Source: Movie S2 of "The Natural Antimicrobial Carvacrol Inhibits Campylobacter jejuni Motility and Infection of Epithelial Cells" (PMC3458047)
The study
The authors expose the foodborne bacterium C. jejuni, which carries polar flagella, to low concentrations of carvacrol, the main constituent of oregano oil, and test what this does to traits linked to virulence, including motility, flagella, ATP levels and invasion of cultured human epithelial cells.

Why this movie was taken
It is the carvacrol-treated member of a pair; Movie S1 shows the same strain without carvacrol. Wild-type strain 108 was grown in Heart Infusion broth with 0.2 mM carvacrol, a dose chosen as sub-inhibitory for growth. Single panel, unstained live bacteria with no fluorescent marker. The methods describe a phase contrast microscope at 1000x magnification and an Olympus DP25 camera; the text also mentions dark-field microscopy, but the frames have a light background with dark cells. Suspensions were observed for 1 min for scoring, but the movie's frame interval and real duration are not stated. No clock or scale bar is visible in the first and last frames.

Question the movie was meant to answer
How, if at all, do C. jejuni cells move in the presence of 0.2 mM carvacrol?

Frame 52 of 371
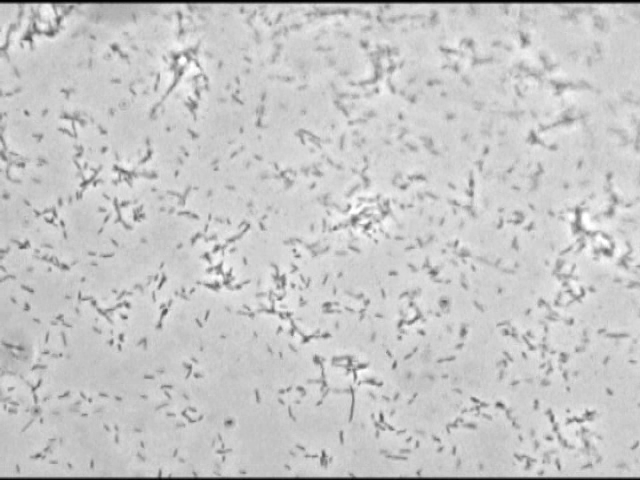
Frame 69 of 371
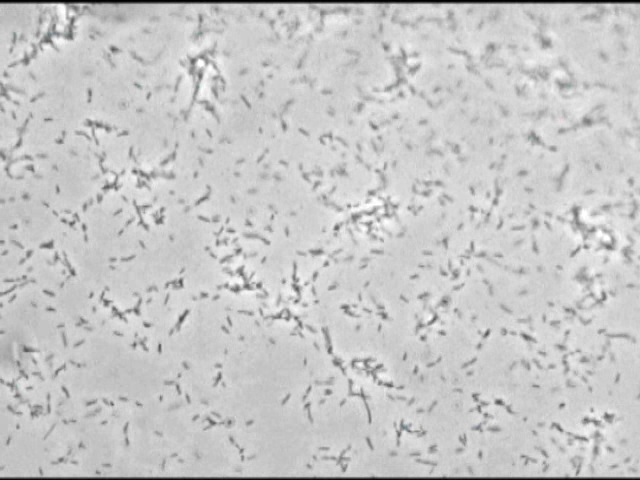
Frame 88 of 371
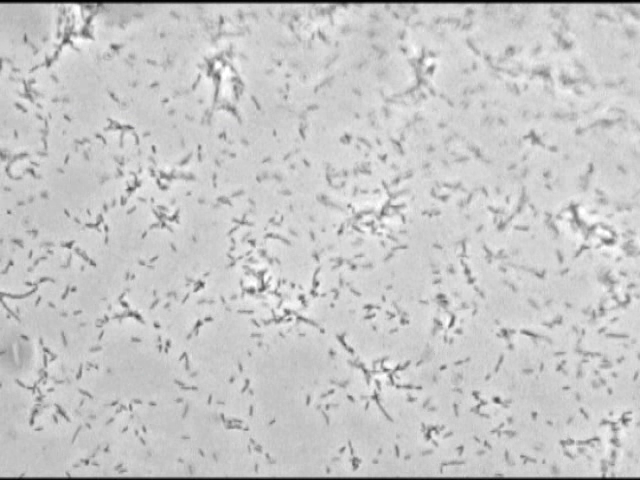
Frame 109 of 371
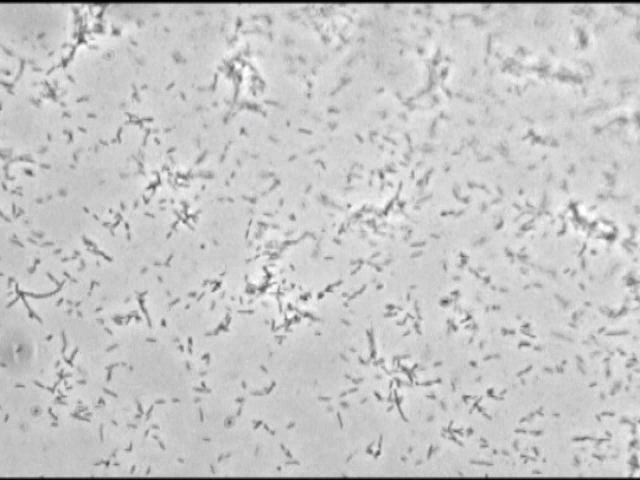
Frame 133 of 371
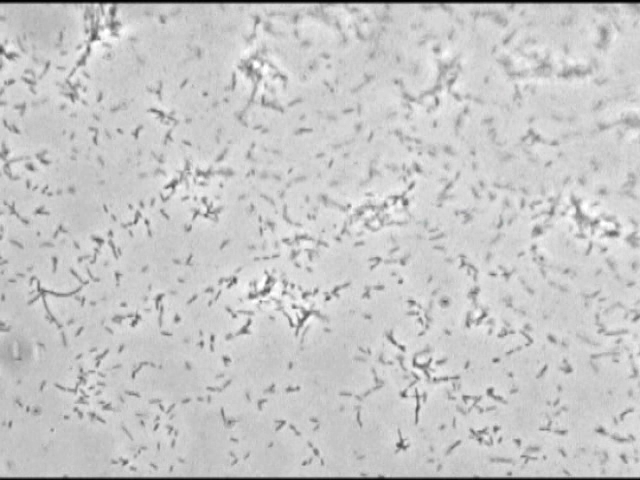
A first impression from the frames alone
A drifting cluster brakes and then stays nearly in place. From about frame 43 to 85 this cluster advances with the surrounding cells. By about frame 100-110 it has almost stopped, and its core barely advances through frame 371 while the star above keeps drifting a long way. The shared drift also slows, but not enough to explain this. The transition suggests that it settled onto or caught on the glass during the movie, a possible first moment of surface attachment. Membership changes, so identity is judged from continuity of the core.

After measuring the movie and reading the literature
A drifting clump of bacteria halts mid-flow
One loose clump of Campylobacter drifting with the liquid slows to a near halt over about 25 video frames while the single cells around it keep flowing, probably because it caught on the glass or on something fixed to it, but what stopped it could not be tested.

The carvacrol movie shows cells and clumps carried rightwards by a slowly fading flow. One clump, left of centre, stops while its surroundings continue. Its core moved at 1.20 px/frame in frames 0-70, near the 1.33 of neighbouring single cells, slowed from about frame 75-80 and was at zero by about frame 103. Over frames 100-160 it moved at 0.13 against 0.77, and over 180-330 at 0.14 against 0.80. Four template sizes agree through the stop and a kymograph shows one continuous band bending. Neighbours did not brake equally and identity did not switch, so the stated refutations fail.

What stopped it is not settled. No wash, flow reversal or depth series exists. I suspected a snag on fixed dots just downstream: two are in place from the first frames and through a later flow jolt, are absent from the untreated movie once its dust is aligned, and cells bridge to them in frames 84-103. But the tests went against a simple trap. A clump lying on these dots in frame 10 drifted off unslowed. Across the movie, 3 of 45 clump patches passing near a strong fixed dot braked, against 2 of 77 others, and dots are not significantly enriched at the stop (P=0.09). A companion group just below braked in the same period, so a jam of neighbouring groups is another possibility.

The reader's 'settled onto or caught on the glass' is thus partly supported: arrest of a passive clump is by far the likeliest account, but the contact is inferred. 'First moment of surface attachment' is too strong. The core crept on by about 28-36 px over the rest of the movie and exchanged members. When a flow jolt at frames 162-175 pushed free cells about 13.5 px downward beyond their drift, the core moved about 7 px. It was loosely held, not firmly bonded.

Nor is the event wholly unique: 5 of 122 tracked patches met a braking rule, two of them from this same site, and most (84) kept drifting. The rule misses the core itself because its track was cut short, so the count is a lower bound.

Movie S1 has no comparable clumps and cannot test it. The paper uses the movies and Table 1 only to score motility. Aggregate-led surface seeding is known in Pseudomonas, and C. jejuni with paralysed flagella can still build biofilm, slowly. Carvacrol lowers C. jejuni biofilm and host-cell adhesion overall. This is a real but single, passive capture event of a known kind, of low interest.

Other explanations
(1) Settling onto bare glass by adhesion or weight, dots incidental: about 0.3. For: gradual slowing; a patch at (124,316) fell to ratio 0.03-0.07 with no strong dot within 15 px; a clump passed over the dots freely. Against: creep and jolt movement argue against firm bonding. (2) Wedging between glass surfaces or on unseen debris or slow neighbouring clumps: about 0.15. For: the lower companion group at (290,310) braked in the same period (0.51, 0.23, 0.16), so the core may have run into a group already slowing. Not separable here. (3) Local flow slowdown or sinking into slower liquid near the wall without contact: about 0.09. Against: nearby cells keep about 0.8 px/frame. Depth is unmeasured; peak contrast hardly sorts cells by speed (r=0.09). (4) Identity switch or fixed-pattern artefact: about 0.01. Against: four window sizes, raw and subtracted tracks, kymograph. (5) Active braking by the bacteria: very unlikely; scored non-motile at 0.2 mM.

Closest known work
Nearest: PMC4807362 (opened, passages): Pseudomonas preformed aggregates landing on a surface seed biofilm. Same: aggregate-led surface contact. Different: species, growth over hours, no halting event. PMC4148357 (opened, passages): C. jejuni with paralysed flagella (pflA) can form biofilm, delayed, while aflagellate mutants do not adhere; compatible, but fixed samples at 12-36 h and no flow tracking. PMC6698798 (opened, passages): carvacrol reduces C. jejuni biofilm; population level. PMC5403884 (opened, passages): carvacrol reduces adhesion to Caco-2 cells. PMC6554397 (not opened, search abstract): flow and motility in Caulobacter colonisation. Left as new: only a frame-by-frame record of one C. jejuni clump stopping in drift.

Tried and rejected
Fixed dots as a general trap: not supported (3 of 45 patches near strong dots braked against 2 of 77 away; one clump crossed these very dots unslowed). Enrichment of dots at the stop site: P=0.09. Flow slowdown alone: ratio falls 0.90 to 0.17. Identity switch. Dots as camera dust: rejected by alignment with S1. Contrast as a depth measure: uninformative. Jolt as proof of attachment: the core moved partly. S1 comparison: large merged objects hold 0-6% of cell area there against 30-37% here (exposure differs), so no clumps to test.

